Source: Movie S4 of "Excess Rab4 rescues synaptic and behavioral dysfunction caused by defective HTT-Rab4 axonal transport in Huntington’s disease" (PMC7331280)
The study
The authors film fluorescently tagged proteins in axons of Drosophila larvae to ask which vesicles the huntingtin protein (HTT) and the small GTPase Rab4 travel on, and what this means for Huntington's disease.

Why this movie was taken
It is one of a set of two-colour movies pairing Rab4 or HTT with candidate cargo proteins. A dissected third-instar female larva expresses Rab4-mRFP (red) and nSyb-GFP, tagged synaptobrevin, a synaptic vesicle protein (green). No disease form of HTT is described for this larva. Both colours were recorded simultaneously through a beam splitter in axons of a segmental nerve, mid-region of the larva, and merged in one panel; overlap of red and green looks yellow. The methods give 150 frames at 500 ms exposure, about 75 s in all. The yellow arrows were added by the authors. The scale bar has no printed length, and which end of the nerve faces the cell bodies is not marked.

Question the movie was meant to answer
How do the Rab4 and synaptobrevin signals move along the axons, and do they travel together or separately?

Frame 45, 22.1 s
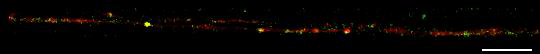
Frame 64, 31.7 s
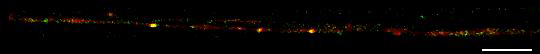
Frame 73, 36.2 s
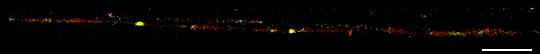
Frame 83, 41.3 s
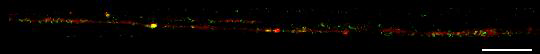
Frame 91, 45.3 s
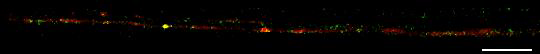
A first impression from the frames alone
Four successive forward runs of the first carrier end at nearly the same place before a fifth gets through. Seen: forward moves end near 19-21 s, 27-30 s, 36-38 s and 55-56 s. Measured roughly from the stationary Rab4 spot, which removes nerve drift, these end points fall within about 0.1 scale bar. The backward excursions end at much more scattered places. The run that starts near 67 s crosses the site around 69 s and becomes the longest of the movie. The small double-positive carrier passes the same region near 42 s, slowly at first and then faster, so the block is not absolute. Inference: the shuttling may be repeated failed attempts to cross a local obstacle (microtubule end, track crossing, mitochondrion or constriction) rather than a free tug-of-war between motors. The notes describe the reversals but not the shared forward limit.

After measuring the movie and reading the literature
Shuttling cargo turns back four times near one spot
In one fly nerve movie, one bright Rab4/synaptobrevin carrier ended four of four leftward moves at nearly the same bend in its path and passed on the fifth; whether a local hurdle or chance caused this cannot be told from one carrier.

A bright carrier positive for Rab4 and synaptobrevin shuttles in an axon of a larva with no disease form of HTT. The first reader noticed that its leftward moves kept ending at one place. What could not be tested comes first: no microtubules or mitochondria were imaged, only one other carrier could be followed through the site, and the other movies do not repeat the pattern convincingly. The cause therefore remains open.

The observation itself holds. I tracked the carrier in every frame and removed the nerve's 10-13 px leftward creep in several ways. Measured from the stationary Rab4 spot, four of four leftward moves that reversed end at 34.4, 34.6, 29.6 and 34.1 px, a tenth of the scale bar. Other references give ranges of 4.8-5.8 px. The carrier's path steps sideways there, and the turns lie within 2-3 px of mid-bend. The fifth run, the longest, hesitates for one frame near 30 px and goes through.

Several measurements speak against a simple block. Rightward turns, at about 43, 43, 66 and 62 px, also come in near-repeats. The stops at the left limit shorten with time. The second carrier passed 34 px quickly, without turning, slowed only beyond it (30-21 px, around 42 s), and had also slowed at 54-58 px.

Chance is a serious rival. Simulated shuttling with independent legs gives such tight end points in 1.6-6.7% of cases. Shuffling the carrier's own pieces gives 2.2% of surrogates with at least four turns. Permuting whole legs gives 0.33, though with three pairs that test has almost no power. The pattern was picked after the fact. Elsewhere, one S5 carrier has two of three left turns at one place; neither S7 carrier clusters; S6, S9 and S1 offer no test.

I put about 45% on some effect of place, about 25% on the one-sided hurdle proposed, and 45% on chance switching. 'Failed attempts' is inference, and the movie does not mark which way the cell body lies.

The paper plots what appears by shape to be this track in Fig. 2b, with the common left limit visible, but the passages read use it only for co-migration. In worms, vesicle precursors pause and reverse more often at fixed sites taken as microtubule ends, yet reverse there only about 5% of the time. Reversal at microtubule intersections is known in cultured cells. What is left as new is one vivid case. Many carriers per site, with microtubule ends labelled, would decide it.

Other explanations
1. Ordinary bidirectional motor switching whose end points match by chance (~45%). For: bootstrap 6.7%, leg permutation 0.33, paired rightward turns, post-hoc selection, S7. Against: piece-shuffle 2.2%, coincidence with the bend.
2. Several sticky places or an elastic tether rather than a one-sided block (~20%, part of the place effect). For: dwell peaks at 32-36 and 52-64 px, repeated right turns at 43, small carrier slow in both zones. Against: right ends vary by 23 px, and it finally leaves.
3. Projection: the path turns in depth at the bend and motion foreshortens (~5%). Against: the carrier reverses by 8-37 px rather than merely slowing, and the fifth run crosses quickly.
4. Drift, tracking or compression artefact (~5%). For: block edge at x=144 and two raw ends at 144.4-144.7. Against: other ends at 139, same result with four references, reversals plain in both colours.
5. Collision with another carrier: the small carrier meets it at frames 79-83, after the third turn, so it cannot explain the first three.

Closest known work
Nearest: PMC7873188 (opened). C. elegans synaptic vesicle precursors pause repeatedly at fixed places taken as microtubule ends; ~73% traverse, and reversals, though rare (~5%), exceed those at random places (<2%). Same: fixed leaky axonal sites with reversals, synaptic vesicle cargo. Differs: many vesicles per site; no single carrier turning four times at one site was found in the parts read. Left as new: only that single case, in a fly nerve, without a marker for the site. Its low reversal rate also speaks against a microtubule end as the cause of four successive reversals.
PMC5482975 (opened in passages): restates that endolysosomes pass, pause, switch or reverse at microtubule intersections. Differs: cultured cells, microtubules imaged.
PMC10645962 (opened in passages): cargos meet blocked roads and traffic jams. Differs: non-axonal, label-free.
PMC10662051 (abstract only): reversals arise in a minimal kinesin/dynein system without regulators; supports the chance rival.

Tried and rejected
Drift as cause (four references agree). Repeated frames (none). Macroblock edge as sole cause. Collision with the small carrier (too late for three turns). Leg permutation (p = 0.33) as decisive test: kept in the record but nearly powerless (floor about 1/3). Small carrier as clean support: weakened, since it crossed 34 px fast and slowed beyond. Replication: one hint in S5, against in S7. The bend was read from time-averaged ridges, which are coarse.

